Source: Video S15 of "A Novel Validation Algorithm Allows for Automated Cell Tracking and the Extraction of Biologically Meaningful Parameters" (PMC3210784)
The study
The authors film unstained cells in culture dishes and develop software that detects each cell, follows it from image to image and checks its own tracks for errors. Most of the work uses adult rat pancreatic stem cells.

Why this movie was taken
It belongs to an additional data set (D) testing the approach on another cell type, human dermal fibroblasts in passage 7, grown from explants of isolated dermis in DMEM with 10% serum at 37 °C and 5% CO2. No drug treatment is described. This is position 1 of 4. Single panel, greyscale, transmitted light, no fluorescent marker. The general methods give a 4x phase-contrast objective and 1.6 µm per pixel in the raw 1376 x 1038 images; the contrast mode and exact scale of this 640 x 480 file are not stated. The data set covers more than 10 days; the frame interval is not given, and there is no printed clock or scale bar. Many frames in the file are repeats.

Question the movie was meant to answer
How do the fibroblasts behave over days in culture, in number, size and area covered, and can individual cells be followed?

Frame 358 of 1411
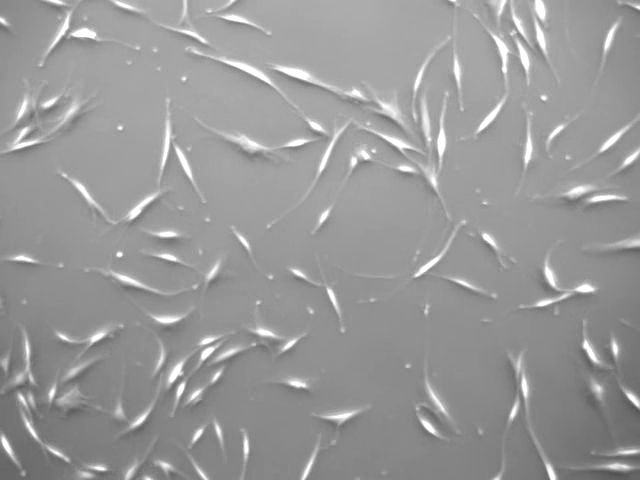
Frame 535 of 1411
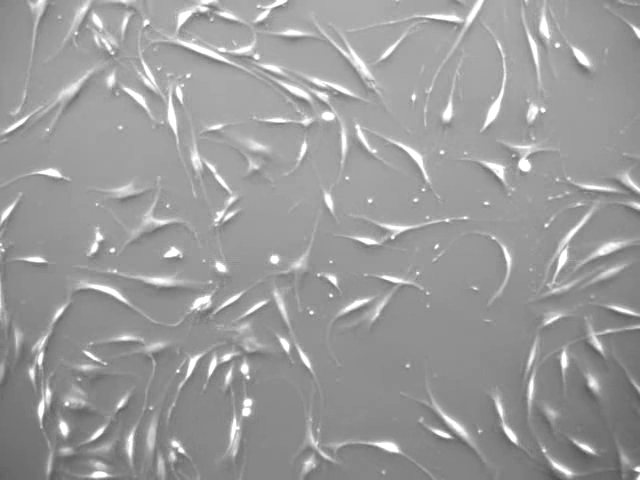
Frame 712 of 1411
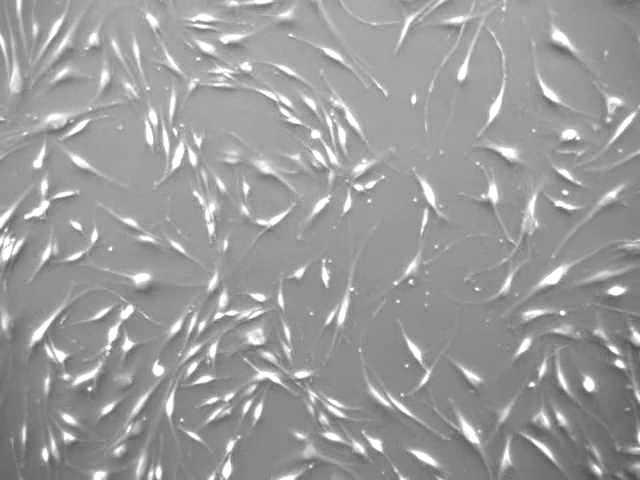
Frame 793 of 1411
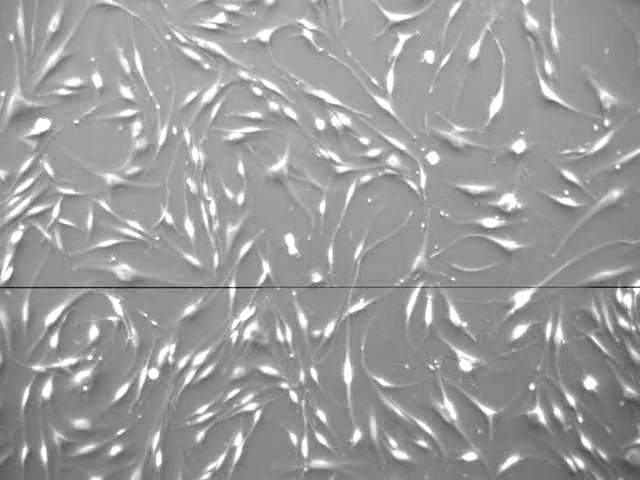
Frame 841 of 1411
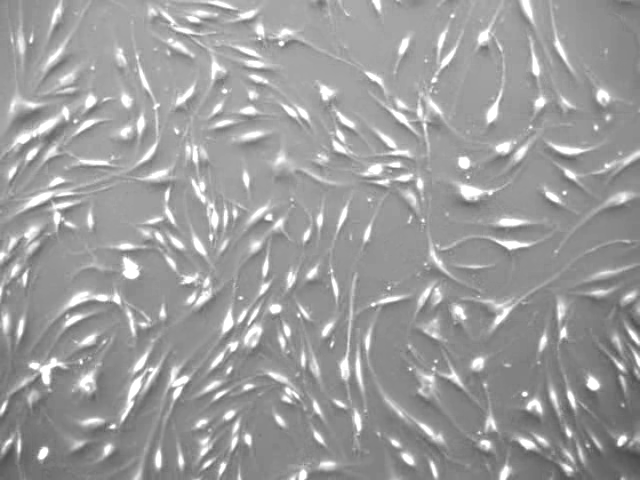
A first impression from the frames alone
A solitary fibroblast crawls around an almost empty circle and leaves a nearly closed ring of thread. Seen: at frame 444 the body is at the top of an arch. By 484, 524, 565, 605 and 645 it has moved clockwise along the same curve to the lower side. A thin thread stays where it has been, so by 605-645 thread plus cell trace most of a ring, and other short cells lie on the ring's left side. The ring holds only small specks and no large central cell. Known: retraction fibres can stay attached after a cell moves on, and fibroblasts can align to curved cues. Inference: steady turning over half a circle with no visible obstacle suggests an intrinsic turning bias, or guidance by an invisible track or the cell's own trail. The notes explain curvature by obstacles and neighbours, which does not fit here. The cells on the left side may be following the same track.

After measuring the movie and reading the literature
Skin fibroblast circles, then returns along its path
One lone human skin fibroblast crawled clockwise round more than half of an almost empty circle about a quarter of a millimetre wide, left a lasting thread and then crawled back along its path; in the same culture 261 of 424 smooth cell tracks turned clockwise, a small excess whose cause is untested.

Missing tests first. Nothing here can show what guided the cell: there is no label for the thread or matrix and no track-free control. The rat-cell control for turning direction failed, with at most nine usable tracks. All four fibroblast positions are one preparation, and the image's mirror state is unknown.

What is seen: one lone fibroblast's body advances clockwise for 202 degrees on a circle of radius 37 px between frames 382 and 661, leaving a thin thread. Its rear tip shortens around frames 505-535, so the cell itself moves. Its front then meets two freshly divided cells on the left. The ring never closes. The cell reverses and travels back along its arc, reaching the upper right by about frame 750. The return was seen in this one cell only.

The first reader's claim that nothing visible guided the turn is only partly right. The tip first bent where it met a thread left by earlier cells; a daughter cell had already moved down the upper-right quadrant; and the tip touched another cell. The lower part had no visible predecessor along it. There, persistence of a bent elongated cell is my inference.

Rings occur in two of three other positions: a solitary clockwise cell in S16, whose thread lasts to about frame 700, and a shared ring in S18 with travel both ways.

A turning bias was tested across the four positions to frame 643. Of 424 smooth tracks 261 turned clockwise (61.6%), and turns above 120 degrees split 26 to 7. Flipping signs by field quadrant gives p = 0.00025 (16 blocks), and mirrored coordinates invert the result. Against it: S16 shows almost none, and slightly the opposite at one threshold; keeping tracks with sharp turns lowers the excess to 56.7%; four positions as units cannot reach significance; and the two halves of a track barely agree in two of four movies. The mean, 0.175 degrees per pixel, is a ninth of the ring's curvature, so it cannot draw the circle, though it might tilt its direction.

The source passages read use these cells to show that tracking works; Figure S2 was not available to open. The nearest opened papers report long-lived footprints that cells return along and fibroblast membrane tracks; handedness on micropatterns is known from abstracts. The ring and return are a new example of known behaviours. The weak bias is a lead, to be repeated with known image orientation, several donors and checked tracks.

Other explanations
1. Intrinsic clockwise bias as main cause of this circle: 0.2. FOR: 261 of 424 tracks (61.6%) without sharp reversals turned clockwise, mean 0.175 deg/px, block-bootstrap CI 0.11-0.25; sign-flip over 16 field-quadrant blocks p = 0.00025; turns above 120 deg 26 v 7; mirrored coordinates gave 38.4%, as they should. AGAINST: ring curvature is 1.54 deg/px, about nine times the mean bias; S16 gives 52%, 0.05 deg/px, and 45%, -0.03 at threshold 50; large turns in S16 6 v 5; keeping sharp turns lowers the excess to 56.7% and 176 v 148; heavier smoothing gives 58.3%; turning in the two halves of a track is nearly uncorrelated here (0.07) and in S17 (0.04), which does not support a steady per-cell bias; S18's ring runs both ways.
2. Guidance wholly by other cells' tracks: 0.12. Explains the upper half, not the lower part.
3. Substrate scratch or fibre: 0.04. No line seen there in frames 301-403; rings in other fields argue against one defect.
4. Body sliding within one static stretched cell: 0.04 for the whole event. Rear tip shortened and front advanced; sliding within a long cell during part of the run or the return is not excluded.

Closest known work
Nearest opened: PMC8257581 (passages). MDCK, Caco2 and another cell type leave long-lived footprints, with fibronectin and laminin, and reverse at the edge of visited ground. Same: return over own path. Differs: mostly printed tracks; no freely drawn ring; here reversal followed cell contact.
PMC10431708 (opened, passages): cancer-associated fibroblasts leave anchored membrane tubes which cancer cells follow. Same: persistent thread behind a fibroblast. Differs: followed by another cell type; no ring.
Abstract openings only: PMC8956187 (self-made contact guidance); PMC6432717 (chiral actin swirling in confined fibroblasts); PMC6527183, PMC9729015, PMC10942803, PMC12677580 (cell-type-specific handedness on micropatterns); PMC3110194 (zigzag turns in amoebae).
Left as new: a freely drawn ring with return, in one dermal fibroblast, and a weak clockwise excess in freely crawling dermal fibroblasts. Nine searches of open titles and abstracts found neither; absence there is weak evidence, and no chirality paper was opened in full.

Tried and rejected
First automatic circle fit locked on a wrong circle; replaced by hand-read ridge points. Long robustness run returned nothing; rerun. Detection thresholds 25 and 50: 59% clockwise each, large turns 17 v 9 and 21 v 7; smoothing 58.3%; longer paths 61.5%; no sharp-turn filter 56.7%. By period: 63.7, 57.3, 62.3%. By spacing: 54.1, 59.2, 64.9% clockwise with wider spacing, but mean turn per pixel 0.24, 0.16, 0.18 shows no such trend, so I withdraw 'stronger in isolated cells'. Half-track correlation: pooled rho 0.23, but by movie 0.07, 0.35, 0.04, 0.32. The naive binomial p of 3.6e-6 treats tracks as independent and is not relied on. With the position as the unit, 4 of 4 with the same sign gives only p = 0.125 two-sided. Rat control S3: 3-9 and 1-6 usable tracks, uninformative. Tracks were overlaid, not each checked by eye; fragments of one cell may count more than once.

